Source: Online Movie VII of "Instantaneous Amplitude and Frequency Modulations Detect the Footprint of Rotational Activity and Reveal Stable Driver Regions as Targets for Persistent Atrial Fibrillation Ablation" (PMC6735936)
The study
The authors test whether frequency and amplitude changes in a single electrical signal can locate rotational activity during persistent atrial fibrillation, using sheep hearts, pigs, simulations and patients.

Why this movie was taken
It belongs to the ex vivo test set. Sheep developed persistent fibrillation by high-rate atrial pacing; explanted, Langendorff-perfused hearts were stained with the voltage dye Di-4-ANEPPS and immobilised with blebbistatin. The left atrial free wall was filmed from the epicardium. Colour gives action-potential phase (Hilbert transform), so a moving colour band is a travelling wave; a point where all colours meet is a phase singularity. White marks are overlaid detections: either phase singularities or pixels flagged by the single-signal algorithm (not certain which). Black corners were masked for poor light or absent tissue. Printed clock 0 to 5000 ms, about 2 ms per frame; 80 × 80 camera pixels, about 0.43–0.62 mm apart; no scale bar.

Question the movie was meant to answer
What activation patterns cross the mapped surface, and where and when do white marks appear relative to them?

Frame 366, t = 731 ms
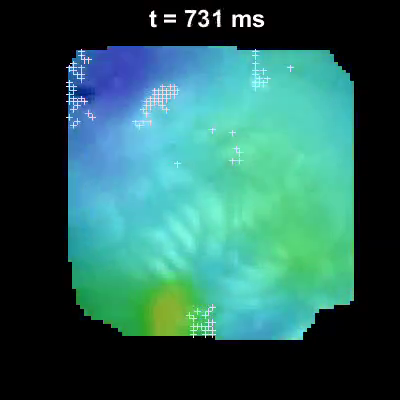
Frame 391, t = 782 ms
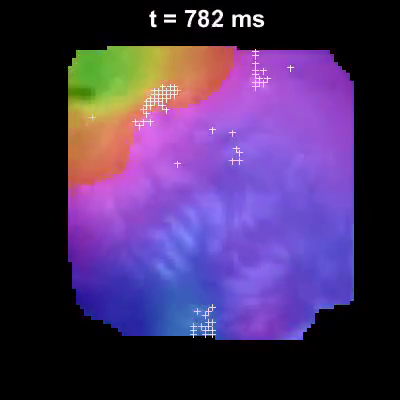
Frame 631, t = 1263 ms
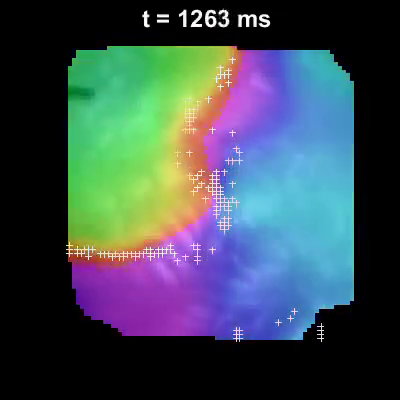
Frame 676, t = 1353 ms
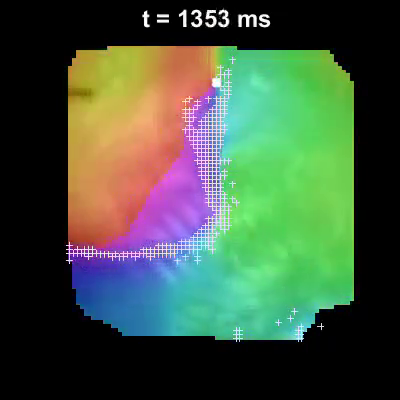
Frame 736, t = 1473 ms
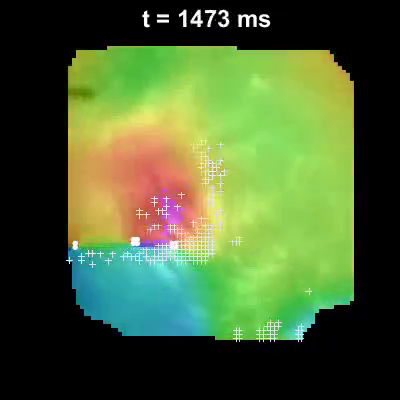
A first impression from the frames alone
Sparse crosses trace the future mid-wall delay line while conduction there still looks smooth. Seen: from about 711 ms, and more clearly at 852 and 1002 ms, a loose chain of crosses runs through tissue with a smooth phase gradient and no square. By 1142 ms the phase step follows nearly the same line. By 1283-1353 ms the line is a dense band of crosses with wavebreak beside it. Inference: the single-signal flag may detect small amplitude or timing changes before a phase map shows block, marking a vulnerable line one or more beats ahead. My notes treated crosses mainly as markers of delay already present. Alternative: a long or centred analysis window could carry the later disturbance back in time.

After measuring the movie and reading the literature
Early crosses are labels filled in afterwards
In a fibrillating sheep atrium, small marks appear on a line several beats before conduction visibly breaks there, but the marking program used the whole recording and can fill its marks back in time, so the lead cannot be taken as a forecast.

The test that would settle this, rerunning the detector with past beats only, cannot be done: the movie contains phase, not voltage. What follows is seen in the pixels or taken from the published rule.

In this fibrillating sheep atrium a loose chain of crosses does lie along the mid-wall while waves still pass smoothly. No singularity was drawn in 6 of 6 sampled frames from 711 to 1052 ms, while mid-wall crosses rose from 10 to 53. At 1002 ms the phase gradient under 59 crosses matched its surroundings, 0.062 against 0.064 rad per pixel; at 1142 ms it was double, 0.161 against 0.083. Only 2.6% of 1335 displaced copies matched the later step as well. The first reader saw correctly.

The inference of a forecast does not follow. A cross labels an interval chosen after the whole five-second signal was analysed: several cycles of rising rate with amplitude loss ending above 80%, or two cycles of high values, with amplitude scaled to the largest value in the trace. For this movie, Online Movie VIII from sheep 4, the authors plot one pixel whose marked bar begins at only 20-25% amplitude loss, roughly 830 ms before the singularity. Three of nine grid pixels near it switch on at 1723-1793 ms, about when that bar starts. Switching is partly beat-locked, and 0 of 59 mid-wall crosses had been on for four cycles by 1002 ms. The lead is best read as hindsight painted backwards.

Some measurements do not help this reading. Fourteen of 59 crosses had been on for more than two cycles, enough for the rule's two-cycle branch. Most detected runs were under two cycles (58% of 2438), and phase-derived cycle lengths did not always shorten. The displaced maps did worse, so that refuter was not met, although selection on later events makes this expected.

In three other hearts and this one, long runs (582, 423, 1591 and 2149; neighbours not independent) had gradients of 1.0-1.7 times the field in the cycle before onset and 3.3-3.9 times in the last cycle. A singularity lay within three pixels in 6-21% of first cycles and 31-41% of last cycles, against 4-8% at random pixels. The marking rule would give this with or without real warning.

The line was not new: its gradient was raised at 30-130 ms, subsided and returned. Structure, a returning core or chance cannot be separated from one surface.

Falling amplitude with rising rate near an approaching core is the paper's own premise. Whether it could warn in real time is untested.

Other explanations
1. True early warning of a vulnerable line (about 8% as a usable forecast). For: gradual amplitude loss before a core is plotted for single pixels; the early map beats 97.4% of displaced copies; in s005 the gradient was already 1.7 times the field in the cycle before onset. Against: marks are selected using later events, so agreement is built in; declines that never reach threshold are not shown. Needed and not possible here: causal rerun, raw amplitude, count of all declining pixels.
2. Returning slow line, e.g. structural (about 30% as a contributor, compatible with the best explanation). For: raised at 30-130 ms. Against: below surroundings at 291-651 ms, not special at 600-1000 ms, and earlier squares no more frequent than in the rest of the box (14 of 59 v 211 of 981). Anatomy untested.
3. Core approaching within the wall (about 15% as a contributor). The authors' reading for sheep 3. Not testable from surface phase.
4. Noise or stale overlay (about 3%). Against: beat-locked switching, grouped onsets, better than displaced copies.

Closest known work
PMC6735936 (opened; the only paper opened): same movie and detector; it plots an early positive interval and explains it by a drifting core approaching. Left over beyond it: only the description of this line, its smooth gradient and its earlier disturbance; no new mechanism. Seen as search openings, not opened: PMC7607254, altered optical waveforms as predictive and consequent of arrhythmia, a different measure; PMC9981424, alternans to ventricular fibrillation, different tissue; PMC4234245, high Shannon entropy at rotor pivots in simulation, location not lead.

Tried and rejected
A first decoding gave no output (apparently out of time) and was replaced. Rebuilding the 4-cycle rule from phase-derived cycle lengths was inconclusive. Run duration as proof of the rule failed: 58% of runs are under 2 cycles and 11% reach about 4. Pre-onset gradient as a sign of real early change was inconsistent: 1.18, 1.70, 1.05 and 0.96 times the field in main, s005, s007, s009. Squares as endpoint were weak: 4 of 59 pixels never met one within 3 px after onset, and the median first square was at 2004 ms; across movies 59-69% of long runs had none nearby in the last cycle.

